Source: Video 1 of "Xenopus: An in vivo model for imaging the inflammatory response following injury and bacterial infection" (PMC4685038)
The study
The authors use transgenic Xenopus laevis larvae with fluorescent myeloid cells (innate immune cells such as granulocytes and macrophages) and film these cells in living, anaesthetised animals, in intact tissue and after sterile or infected wounds.

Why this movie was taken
It is part of the basic description of myeloid cells in intact larvae; no wound is described for this movie. The larva carries lurp1:GFP, which labels most myeloid cells (green), without separating granulocytes from macrophages. It is a single panel, GFP merged with transmitted light (grey). The caption places the field at the dorsal longitudinal anastomosing vessel (DLAV), although the main text cites this movie when discussing the ventral fin; the vessel is not labelled in the frames. The printed clock runs from 0 to 64 sec; the frame interval is not stated. Scale bar 50 µm.

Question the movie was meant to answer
Where are the GFP-labelled cells in this field, and how does each behave over about one minute?

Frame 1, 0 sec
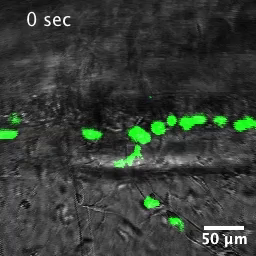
The innate immune system of this unwounded Xenopus larva keeps myeloid cells on standby in both blood and tissue, and lurp1:GFP marks most of them without separating granulocytes from macrophages. In vertebrate larvae generally, some myeloid cells are carried by the blood, some adhere to or crawl along vessel walls, and others patrol the interstitial tissue, extending and retracting protrusions as they sample for damage or microbes. About a minute of filming should separate these modes: flow can sweep a cell away within seconds, whereas a crawling cell typically covers only micrometres to perhaps ten or so.

At the start, most labelled cells lie in a file parallel to the body axis, along the border between the denser trunk tissue and the clearer fin. They are round to oval, roughly 12–30 µm long, and some touch or overlap. This single file suggests confinement in or along a vessel, plausibly the DLAV named in the caption, but no vessel wall is identifiable and one frame cannot show flow. Just finward, one cell is stretched and branched over about 40 µm, a shape typical of a cell gripping and probing tissue. Two more compact, irregular cells sit in the fin beside fine oblique lines, which could be small vessels, nerves or matrix folds.

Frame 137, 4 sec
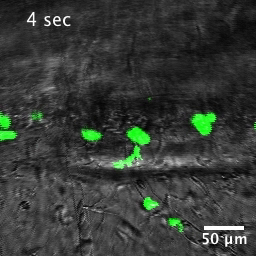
Blood flow is now carrying part of the myeloid file along a broad vessel, so the file holds two populations rather than the single queue suggested earlier. Unlabelled contents turn over continually in a band roughly 35–45 µm wide along the file, probably streaming erythrocytes. Within it, several round labelled cells advance in one direction along the body axis at roughly 20–25 µm/s, too fast for crawling. The foremost leave the field. Those behind reach, within about a second, a dimmer elongated cell that holds one position from the start, and they bunch over it. The resulting outline then drifts only some 15–20 µm over the next few seconds and turns as the passing cells shift. The band is several cells wide, so contact with the wall or with the stationary cell is likelier than a narrow lumen; the cells may also simply overlap in projection. Upstream, a dim cell travels nearly 30 µm and another enters the field, so the supply continues.

Two oval cells and one at the upstream edge also hold their places. They lie at the band's finward margin, so they are probably adherent to the wall or just outside the vessel. The branched cell and both fin cells barely change, consistent with tissue residence.

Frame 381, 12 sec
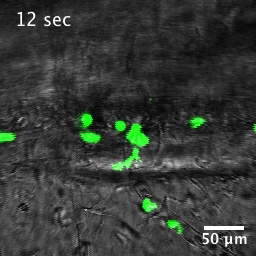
Blood flow moves myeloid cells along two crossing routes that differ enormously in speed. At about 5 sec one labelled cell shoots finward out of the trunk, crosses the lane without stopping and runs down the fin line that lies across the body axis, covering about 220 µm in half a second. That is over 400 µm/s, so it is freely carried, probably in an intersegmental vessel that continues into a fin capillary. Because it is not diverted into the lane, the two vessels may cross at different depths.

In the lane itself, the cluster breaks up by about 5.5 sec, so it was a transient pile-up rather than a stable aggregate. The stationary elongated cell is left in place, suggesting wall adhesion, while its companions move on and leave the field.

Upstream, new round cells arrive in sequence. The leader covers about 50 µm in little over a second, then slows to roughly 10 µm/s or less near the larger oval cell, ending beside it at 12 sec. A follower also slows on approach, while a cell farther upstream speeds up to about 30 µm/s, so the late slowing looks local. Wall contact or the oval cell itself could cause it.

The moving lane runs along the trunk side of both ovals, which remain fixed. The branched and fin cells show no clear migration.

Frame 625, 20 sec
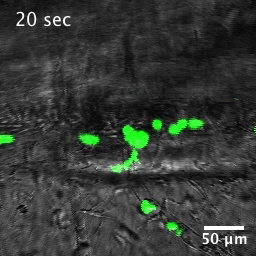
Blood flow shows its wiring here: a fin channel drains myeloid cells into the lane at the larger oval cell. From about 16 sec a round labelled cell travels trunkward along the channel between the oblique lines, lingers briefly beside the farther fin cell, passes the nearer one and the branched cell, and merges with the larger oval by 17.4 sec, some 180 µm in 1.6 seconds. Both original fin cells stay put as it passes, so they line or adjoin this channel without blocking it. At 15 sec another cell crosses from trunk to fin in about half a second along the same route as the one at 5 sec, so that path is fed repeatedly and fast.

In the lane, the slow stretch beside the larger oval is thus also a junction. Two round cells creep toward it at only about 3–5 µm/s. One earlier occupant leaves at 13 sec at roughly 45 µm/s; a cell hidden over the oval and one of the creepers leave from about 16.6 sec at only 10–15 µm/s. At about 18 sec an upstream arrival covers some 115 µm in under a second, over 100 µm/s, then brakes there too. A general fall in flow cannot explain that; merging streams, wall contact or the oval itself could.

The stationary downstream cell stays put while one neighbour passes it, as firm adhesion would predict. The ovals and branched cell also remain.

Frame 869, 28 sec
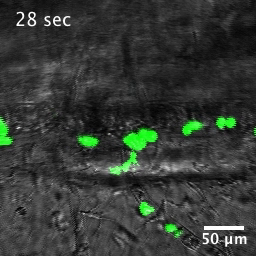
Blood flow keeps feeding myeloid cells through the lane, but their speeds rise and fall independently, which points to local wall contact or crowding rather than pulses in overall flow. The round cell beside the larger oval creeps at roughly 3–6 µm/s until about 26 sec, then pulls free and covers close to 40 µm in the last second or so, reaching the adherent downstream cell. Meanwhile a new arrival passes the smaller oval at about 30 µm/s and catches up at the larger one by 28 sec.

A second slow spot appears just past the adherent downstream cell: two round cells there drop to about 3–8 µm/s, while another leaves the field at over 20 µm/s. The stream of unlabelled contents is several cell widths across here and keeps changing throughout, so the slow cells are probably rolling along a wall while blood passes them.

The ovals, branched cell and both fin cells hold position. Dark texture changes between the oblique lines beside the fin cells, strengthening the capillary reading: unlabelled blood cells, probably erythrocytes, seem to pass while these myeloid cells stay in or against the vessel.

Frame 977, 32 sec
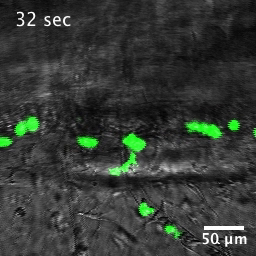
Flow is carrying myeloid cells past the adherent downstream cell, while brief holds set the pace of each one. The stretch beside the larger oval has emptied: the cell last held there moves off steadily at about 15–20 µm/s and changes orientation as it goes. It passes the adherent cell at about 31 sec, so it may be tumbling or rolling, or be two cells travelling together.

The slow spot farther along persists. One small round cell darts about 25 µm past the adherent cell in under a second, then stalls for roughly 2 sec until the tumbling cell reaches it. A neighbour creeps at about 4 µm/s while its partner leaves at around 25 µm/s. Repeated wall contact would explain this better than a fully blocked lumen.

Upstream, two arrivals creep in beside the stationary edge cell and separate only near the end.

The ovals, branched cell and fin cells remain in place. Dark material comes and goes in the channel leading to the nearer fin cell, probably passing erythrocytes.

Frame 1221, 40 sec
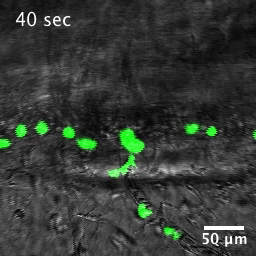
Blood flow delivers myeloid cells to the larger oval faster than the oval's surroundings release them. At the start the last movers downstream leave the field by about 33 sec; after that nothing else is seen moving on from the oval. One round cell dashes from the upstream pair, covering about 85 µm in a second, then brakes hard past the smaller oval and creeps at roughly 4 µm/s to the larger one by about 37 sec. Such abrupt braking beside the same cell again points to a local cause.

A dimmer cell follows at roughly 13 µm/s, speeds up past the smaller oval and arrives by 40 sec, so the two probably now overlap there. Its dimness more likely reflects depth than weaker lurp1:GFP expression. Farther upstream a round cell keeps station beside the upstream edge cell while two arrivals overlap and pass it, adding another holding site, although overlap hides whether cells swapped there.

Downstream, the small round cell that halted about 25 µm beyond the adherent one just before 30 sec is still there. Unlabelled contents keep changing through the whole lane, so blood has not stalled and firm attachment is the better reading.

The channel between the oblique lines is clearly outlined, with dark, beaded contents reaching up toward the branched cell. The ovals, branched cell and fin cells hold position.

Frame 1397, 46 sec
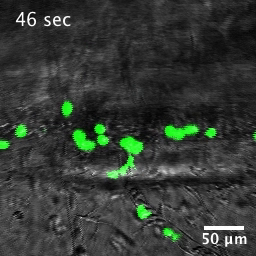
Blood flow is again clearing the larger oval: the two overlapping myeloid cells there move off together from about 42 sec, first at roughly 15–20 µm/s, then slow until the leader creeps up to the adherent downstream cell. The earlier pile-up was therefore a temporary hold.

The hold has shifted to the smaller oval. One cell dashes about 23 µm, then creeps behind another at only 2–8 µm/s. From 42 sec a newcomer travels at 30–40 µm/s and overtakes both on the trunk side, so the lumen is not plugged here; wall rolling or brief adhesion fits better. The slow leader then breaks free beside it. Upstream, a round cell stays put throughout as the newcomer passes, suggesting firm adhesion.

Just before 46 sec a labelled cell appears deep in the trunk and runs some 75 µm finward in under 0.3 sec, close to 300 µm/s, reaching the trunk edge of the lane. It follows the route of the cells that crossed at 5 and 15 sec, so an intersegmental vessel delivers it at free-flow speed, many times faster than its neighbours in the lane. The ovals, branched cell, fin cells and downstream adherent pair hold position.

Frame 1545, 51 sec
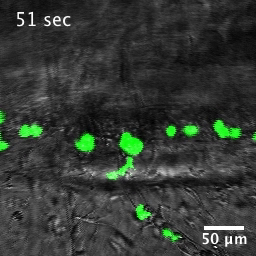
Blood flow carries one myeloid cell out to the fin and brings another back, completing the circuit seen in earlier transits. The trunk cell crosses the lane and runs down the fin line across the body axis, leaving the field by about 46.4 sec. From 47.8 sec a round cell then travels trunkward along the oblique channel at about 130 µm/s, overlaps the farther and then the nearer fin cell, which makes the nearer one look briefly rounder, passes the branched cell and joins the larger oval by about 49.2 sec. The fin capillary therefore drains into the lane at this oval.

Two lane cells were already held there. About 0.3 sec after the fin cell joins, the one on the trunk side, which had slowed to roughly 5 µm/s, jumps about 35 µm in under a second, while its partner remains against the oval. A nudge or altered flow from the incoming cell could have freed it, but the timing alone does not prove that.

Flow also frees the second downstream cell, held since about 30 sec. A slow-moving pair passes the adherent downstream cell and reaches it at about 49 sec; by 51 sec its site is empty and three cells lie farther along, so its hold was reversible. The first adherent cell stays put. The creeping cell at the smaller oval now overlaps it.

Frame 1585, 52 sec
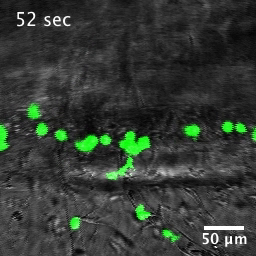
Blood flow sends another myeloid cell from trunk to fin straight across the lane, so this crossing route and the lane run as separate streams here. Late in this interval a round cell appears about 70 µm inside the trunk, moves some 40 µm finward in about 0.13 sec, is on the finward side of the lane by the next step, and then lies beside the fin line across the body axis. It covers nearly 190 µm in 0.4 sec, over 400 µm/s. The fin cell seen at 52 sec is therefore almost certainly the trunk cell, and it never joins the lane traffic.

The lane itself delivers a burst of arrivals. The leader covers about 40 µm at well over 100 µm/s, brakes on the trunk side of the smaller oval and slides along it, and one round cell then emerges downstream, either this newcomer or the one held there before. The next arrivals brake farther upstream, and one dimmer cell slows near the trunkward edge of the lane.

At the larger oval a second round cell now shows on the downstream side while another stays on the trunk side; the new one is perhaps the cell that came in from the fin. Another moves at about 20 µm/s to overlap the adherent downstream cell. Dark contents shift in both fin channels, probably erythrocytes. The ovals, branched cell and two original fin cells stay put.

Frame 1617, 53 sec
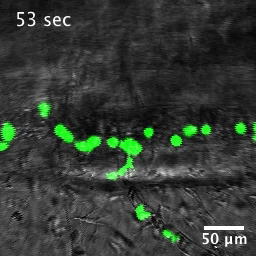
Blood flow frees several held myeloid cells within about a second of one another, but each starts at its own moment, so local release remains the simplest reading. Both round cells at the larger oval leave: the downstream one breaks away first, jumping about 15 µm in roughly 0.2 sec before settling to about 30 µm/s, and the trunk-side one follows about half a second later by sliding round the oval. Meanwhile the cell overlapping the downstream adherent cell moves past at about 15–20 µm/s, leaving it in place. This confirms that one cell grips while another passes. Farther along, one cell exits and another advances.

Behind them, the next cell reaches the vacated oval, two arrivals close up near the smaller oval, and a round cell separates from the stationary edge cell.

In the fin, the cell that crossed from the trunk is gone within about 0.2 sec, as expected if it left the field at the speed it arrived, and dark, beaded contents show along that path. The ovals, branched cell and two fin cells hold position.

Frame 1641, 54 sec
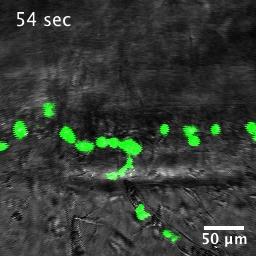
Myeloid cells are still flowing freely downstream while a new queue forms at the larger oval, so holding and release depend on position along the lane. The first cell released, from the downstream side of the oval, travels about 22 µm in roughly 0.8 sec. It slips along the fin side of the adherent downstream cell, slowing from about 30 to 15–20 µm/s on meeting it, but it does not stop. The adherent cell stays put, so contact here brakes passing cells without plugging the lumen. The cell released later, from the trunk side, follows some 35 µm behind at about 25 µm/s, and the cells farther along keep moving at about 15–25 µm/s.

At the larger oval, the lead arrival is almost stationary, and the next leaves the smaller oval and closes up behind it at about 12 µm/s. Cells a few tens of micrometres apart thus move or stall at the same moment, as wall contact or crowding would predict. Upstream, the cell freed from the edge advances at nearly 20 µm/s.

Dark, beaded contents now show more clearly in both fin channels, supporting erythrocyte passage. The ovals, branched cell and two fin cells hold position.

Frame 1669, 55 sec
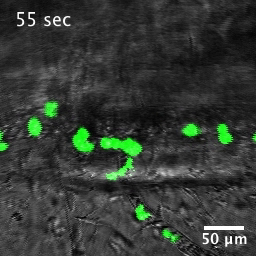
Local contact continues to set how far each myeloid cell goes, because the cells' jumps are not shared along the lane. Midway through the interval, the round cell that had just slipped past the adherent downstream cell and the one following behind it each jump about 9–12 µm in under 0.2 sec, and the cell at the field's downstream edge starts to leave. A neighbour only a cell length or so ahead does not jump; it advances about 5–8 µm over the whole interval, and the queue upstream hardly moves. A surge in the whole stream should have pushed these too, so two releases that happen to coincide, or a disturbance confined to part of the stream, fit better. The follower then brakes against the adherent cell and overlaps it, while the first reaches the slower neighbour.

At the larger oval, the queue stays nearly stalled and its rear cell tightens by only about 6 µm. Behind it, a round cell reaches the trunk side of the smaller oval at roughly 20 µm/s, an upstream cell follows at a similar speed, and another enters. One more cell creeps only about 3 µm, trunkward of the lane's main traffic.

Dark contents shift through both fin channels, consistent with erythrocyte flow, while the ovals, branched cell and fin cells stay put.

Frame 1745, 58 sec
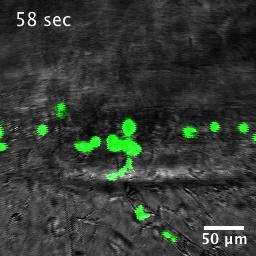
Myeloid cells can pass the larger oval without joining its queue, so that hold is not a plugged lumen. The big arrival seen upstream covers nearly 40 µm in about half a second, then slows stepwise to about 25 µm/s, skirting the queue on its trunk side, and is now abreast of the larger oval. The band of moving contents is wide enough here for cells to pass one another. Behind the larger oval, a smaller round cell joins the queue, which packs tighter without visibly releasing anyone.

That first fast step coincides with a jump by the leading cell of the downstream pair, but the clock also runs ahead of the frames by about 0.2 sec here, so missing frames probably make both steps look larger and simultaneous. The leader's partner stays almost still for over a second before leaving at about 35 µm/s, and the cell freed from the adherent one stalls about 30 µm beyond it, near an earlier hold site. Each cell therefore seems to be held and released on its own.

A round cell hidden over the smaller oval emerges at the end. The trunkward cell creeps about 12 µm and dims, probably shifting in depth. The ovals, branched cell and fin cells stay put.

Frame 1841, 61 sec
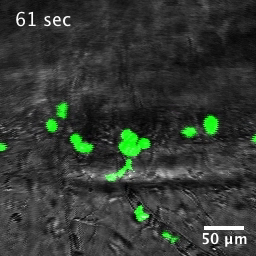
Blood flow rushes the large myeloid cell past the larger oval's queue, then local contact takes over: it averages about 90 µm/s, briefly reaching some 150 µm/s, on its way to the adherent downstream cell, brakes to 15–20 µm/s while overlapping it, and by 61 sec barely moves about 27 µm beyond. The smaller cell that had stalled there starts moving again as the large one reaches the adherent cell, and has left the field before the large one stops. Different cells now stall at the same spot, which suggests a sticky stretch of wall, although a slower branch of the stream could do the same.

The larger oval's queue now gives way. The cell from the smaller oval joins it, one member shifts round the trunk side, and a round cell emerges downstream, though overlap hides which one. The next arrival slows from about 30 to 5 µm/s against the smaller oval. Upstream, another cell quickens from 15–20 to nearly 50 µm/s as the large cell stalls, so their speeds are locally set.

The trunkward cell has stopped creeping; the ovals, branched cell and fin cells hold position.

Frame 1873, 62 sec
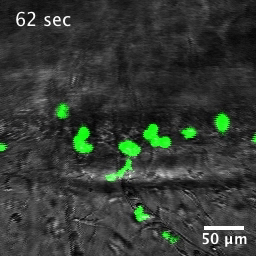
Blood flow now clears the whole queue from the larger oval, and the oval stays put alone, as firm adhesion would predict. At first the released group, at least four round myeloid cells, only creeps and rearranges on the oval's trunk and downstream sides. It then peels away and travels some 25–30 µm in about half a second, still touching or overlapping, so cell contact or a shared stream may keep it together.

The large cell stalled beyond the adherent downstream cell also picks up, by about 7 µm over some 0.4 sec. The two starts overlap only loosely, so a shared surge is possible but weakly supported.

Upstream, the next round cell behaves differently: it leaps about 15 µm in 0.2 sec, then brakes against the cell held at the smaller oval and edges along its trunk side. That pile-up does not release, so local contact still decides which cells yield.

The adherent downstream, branched, trunkward and fin cells hold position, while dark contents keep shifting in the fin channel.

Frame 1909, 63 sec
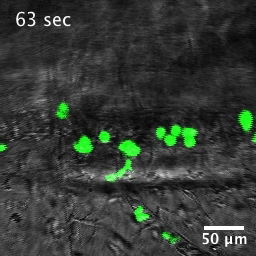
Blood flow spreads the freed queue into separate round myeloid cells, so their overlap was a temporary bunch rather than a bound clump. Each advances about 15–30 µm in roughly a second. The leader slips to the fin side of the adherent downstream cell and brakes there, while the adherent cell stays put.

The smaller oval now lets one cell go. The newcomer on its trunk side runs about 27 µm downstream, while the cell held there earlier apparently shifts trunkward but stays in contact. The freed cell stalls about 10 µm short of the larger oval, so physical contact with it is not needed for every slowdown.

The leader and this freed cell both slow late in the interval, each on nearing a resident cell. The large cell farthest downstream, with none in its way, keeps going at about 25–30 µm/s. Their speeds therefore look set by place rather than by a common beat. The ovals, branched, trunkward and fin cells hold position.

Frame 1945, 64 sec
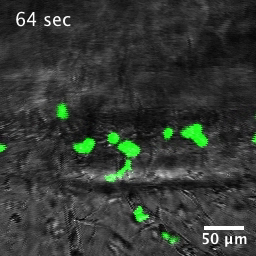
Blood flow brings the released myeloid cells up to the adherent downstream cell, where they bunch again. The fin-side follower leaps roughly 11–13 µm in under 0.3 sec, while its neighbours and the large cell ahead advance only 3–4 µm, which favours local release. The leader moves past at about 14 µm/s, a follower emerges on the trunk side, and the adherent cell appears to stay put within the overlap. The rear cell lags at about 7 µm/s, while the large cell has almost left the field.

Upstream, the cell stalled short of the larger oval creeps up to its edge, and another slides from the trunk side to the downstream side of the smaller oval, as wall contact would allow.

Over this minute, then, the labelled cells show three main behaviours: free carriage at hundreds of micrometres per second from trunk to fin, with return along the oblique fin channel into the lane; intermittent, much slower transport along the lane; and persistent residence. The ovals, branched cell and two fin cells never clearly migrate, though the nearer fin cell has slowly pushed out a trunkward lobe and the farther one has shrunk and dimmed. Adhesion and tissue location remain inferred.

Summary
Blood flow moves lurp1:GFP-positive myeloid cells through a small vascular circuit, while other labelled cells stay in place. Four cells, at about 5, 15, 46 and 52 sec, shoot from the trunk across the border lane into the fin at roughly 300–500 µm/s. Two others, at 16–17 and 48–49 sec, return from the fin along the oblique channel at about 110–130 µm/s and join the lane at the larger oval cell. Lane cells all travel one way, much more slowly: about 5–24 µm/s for the middle half of measured steps, with bursts above 100 µm/s and repeated creeping or pauses. They slow at the larger oval, the smaller oval and two sites downstream. Others overtake them, and the band of moving contents is about 35–45 µm wide, so the path is not plugged. One dimmer cell holds a downstream site throughout; another stops beyond it from about 30 to 50 sec, then leaves. Speed changes are not correlated between lane cells, so local contact explains the stop-and-go better than a strong shared pulse. The ovals, branched cell and two fin cells keep their relative positions; their apparent shift matches whole-tissue drift.

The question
The movie largely answers this. Changing unlabelled contents reveal a broad border vessel, intersegmental vessels in the trunk and two fin capillaries. Round cells travel in the border vessel. One resident lies within that stream; the larger oval sits at its junction with the oblique capillary, and the smaller oval and upstream edge cell lie at its finward margin. The branched cell lies over the oblique capillary and the two fin cells along one side of it. The transits at 5, 15–17 and 46–52 sec show connections, and 0, 28 and 64 sec separate residents from passers-by. No resident clearly crawls, though one minute is short for detecting that. Vessel name, exact luminal or tissue position and cell type remain unresolved, because neither endothelium nor subtype is labelled.

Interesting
First, myeloid cells in the lane travel ten or more times slower than those crossing to the fin, and repeatedly slow at the same places without a wound. They may be rolling in a marginated pool, with adhesive sites or a junction where streams merge. Confidence is high for the slowing, moderate for rolling. Fast volumetric imaging with labelled endothelium and erythrocytes, then selectin or integrin inhibition, would separate these.

Second, both fin cells hold position while their outlines change: the nearer one slowly extends a trunkward lobe, and the farther one loses about a quarter of its visible area and dims from about 45 sec. They could be sampling tissue, deforming beside flow, or shifting in depth. Confidence is low to moderate; z-stacks with a membrane marker and injected dextran would test this.

Third, the trunk-to-fin stream crosses the lane without joining it, while the oblique channel drains into it, as an arterial supply and venous return would. Continuous blood-like contents and this drainage argue against the lane being a lymphatic, although in Xenopus tadpoles a large lymph vessel runs just dorsal to the DLAV [PMC3773334]. Confidence is moderate to high for the circuit, low for naming its arms; dextran angiography would decide.

